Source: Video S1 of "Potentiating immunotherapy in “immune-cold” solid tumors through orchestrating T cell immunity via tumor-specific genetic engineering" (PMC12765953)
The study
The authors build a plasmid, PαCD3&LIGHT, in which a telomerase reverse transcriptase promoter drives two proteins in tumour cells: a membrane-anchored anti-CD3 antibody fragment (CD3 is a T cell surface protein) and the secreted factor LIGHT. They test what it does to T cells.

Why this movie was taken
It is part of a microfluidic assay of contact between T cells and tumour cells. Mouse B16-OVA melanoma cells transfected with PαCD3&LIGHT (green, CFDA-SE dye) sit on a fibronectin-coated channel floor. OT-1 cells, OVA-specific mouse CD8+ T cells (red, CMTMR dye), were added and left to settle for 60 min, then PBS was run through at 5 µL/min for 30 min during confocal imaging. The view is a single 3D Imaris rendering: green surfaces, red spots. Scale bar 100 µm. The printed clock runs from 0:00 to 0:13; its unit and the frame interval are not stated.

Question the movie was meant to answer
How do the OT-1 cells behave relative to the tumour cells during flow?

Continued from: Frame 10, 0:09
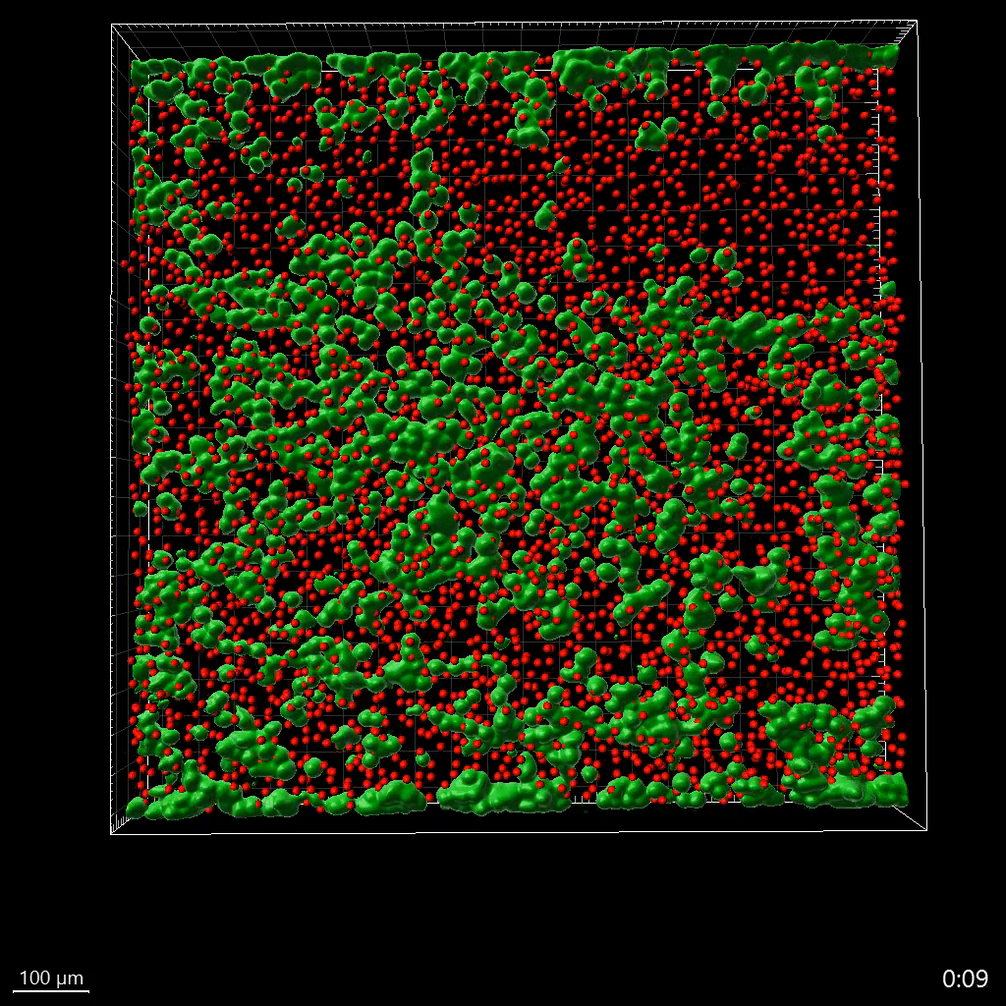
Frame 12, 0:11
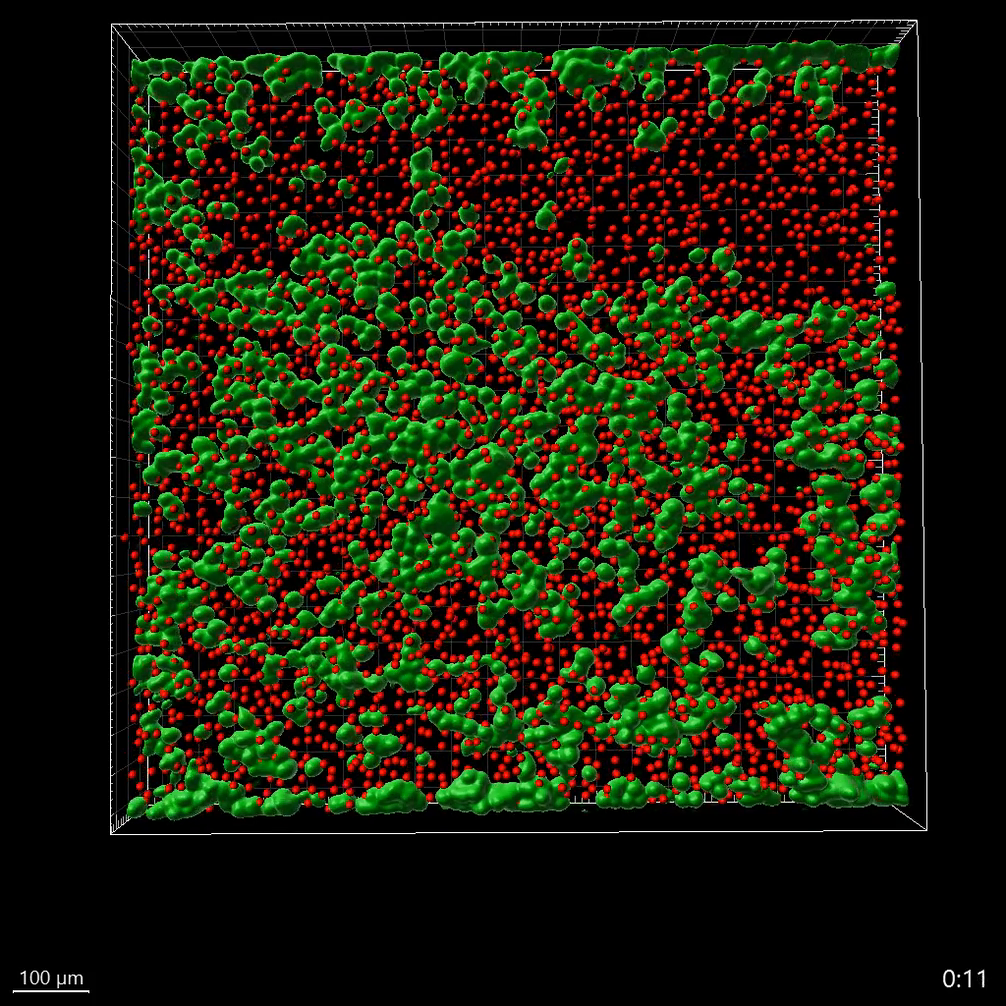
OT-1 cells stay put in large majority, on melanoma and floor alike: about three quarters hold at each step in both places. T cells on the isolated cluster and on the nearly solitary rounded melanoma cell hold through both steps. Lasting receptor or integrin bonds fit this better than shelter, but because bare-floor cells hold as well, neither tumour recognition nor anti-CD3 can be singled out. Some of the apparent exchange is not real: about a third of the T cells missing after the first step reappear at the same place in the second, well above chance, so they were probably overlooked by spot detection or hidden.

An oval melanoma cell beside the former crowded pocket was almost free of T cells but seems to carry one or two in the second step, while its visible outline shrinks by about a quarter. These may be new contacts, with the tumour cell contracting or being partly hidden. One late change in a surface rendering is not evidence of killing.

The pocket does not keep emptying, and open floor remains well populated beside bare patches. Gain and loss are roughly balanced, with no selective washout, and the melanoma layer remains anchored.

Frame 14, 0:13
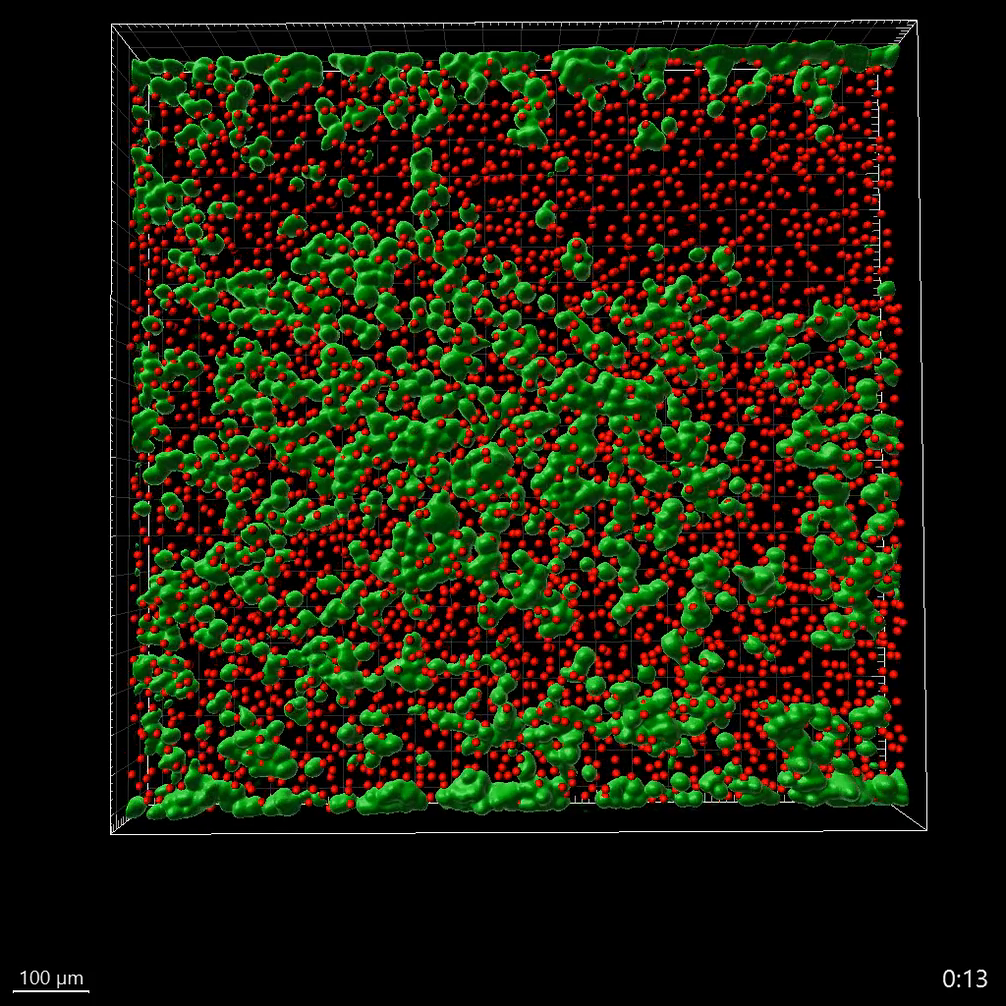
OT-1 cells finish the recording more firmly placed than they began: about 80% hold at each step, against about half at the start, and equally over melanoma and on the floor. T cells remain on the isolated melanoma cluster and on the rounded cell through both steps. Such contacts could rest on TCR-triggered LFA-1 adhesion, with anti-CD3 a possible added tether, but the floor cells reach the same stability without a visible target. Adhesion strengthening on any surface, crawling that slows in PBS, or the early departure of the loosest cells would each explain the rise.

The oval melanoma cell beside the pocket looks larger again, and its surface is almost free of T cells in both later frames. Those contacts at 0:11 were therefore brief or only overlap, and the apparent shrinkage was probably partial masking or surface rendering.

T cells still cover the open floor. The visible total is only about 5% below 0:00, so flow has not stripped unbound cells. The movie shows strong retention of the whole T cell carpet and no selective persistence on tumour; crediting the plasmid requires comparison with the untransfected condition.

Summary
OT-1 CD8+ T cells and fibronectin-anchored B16-OVA melanoma cells share a channel floor on which flow tests their adhesion. Normally, T cell receptor engagement activates LFA-1, which grips ICAM-1 [PMC6290345]. If this is the plasmid condition, membrane-anchored anti-CD3 could add a tether and LIGHT could costimulate.

At 0:00 T cells covered tumour and floor, with fewer visible over tumour surfaces. From the first step about half kept their places to within about 3 µm, rising to about 80% by 0:13, in equal shares over melanoma and on the floor. The pair on an isolated melanoma cluster is a clear example from 0:01 to the end; the T cell on a rounded tumour cell shifted about 8 µm at 0:04 and then stayed. Floor crowds were transient, gathering at 0:04 and 0:07 and thinning by 0:05 and 0:08. The visible T cell total fell only about 5%. The melanoma layer stayed anchored, and neither general washout nor tumour killing was evident.

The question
During flow most OT-1 cells stay where they are, increasingly so, and as firmly on the floor as on melanoma. They neither accumulate on tumour nor wash off the open floor.

The companion movie of the assay behaves differently. Its T cells rearrange almost wholesale until 0:04: only about 10% on tumour and 20% on floor keep their places per step. The visible number falls by about a third, mostly between 0:04 and 0:06, and the survivors then hold. If that is the untransfected condition, the contrast fits stronger holding with PαCD3&LIGHT. It is one movie each, rendered differently and without condition labels. Because floor cells are retained too, the contrast cannot be assigned to direct anti-CD3 contact; a difference in drag between channels would look similar. Spots are matched by position, overlap does not prove contact, and arrivals could hide losses.

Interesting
1. Floor T cells hold as well as tumour-associated ones throughout. Their integrins may grip fibronectin, secreted LIGHT may act on all T cells, or drag may be weak. The equality is clear; its cause is uncertain. Block α4β1 and α5β1, compare PBS with and without Ca²⁺/Mg²⁺, test anti-CD3 and LIGHT plasmids singly, step up the flow and count cells in the outflow.

2. Holding rises from about half to about 80% per step. Adhesion may strengthen, crawling may slow in PBS, or the loosest cells may leave early. The rise is clear, though changing spot detection could contribute. Compare live and fixed T cells, with a no-flow control in medium and in PBS.

3. T cells on one melanoma cell differ in persistence (0:05): one stayed while brief visitors left. They may differ in receptor or LFA-1 engagement, or anti-CD3 may be patchy. Confidence is low to moderate. Track raw fluorescence with anti-CD3 and ICAM-1 labelled, then block LFA-1 and MHC class I separately.

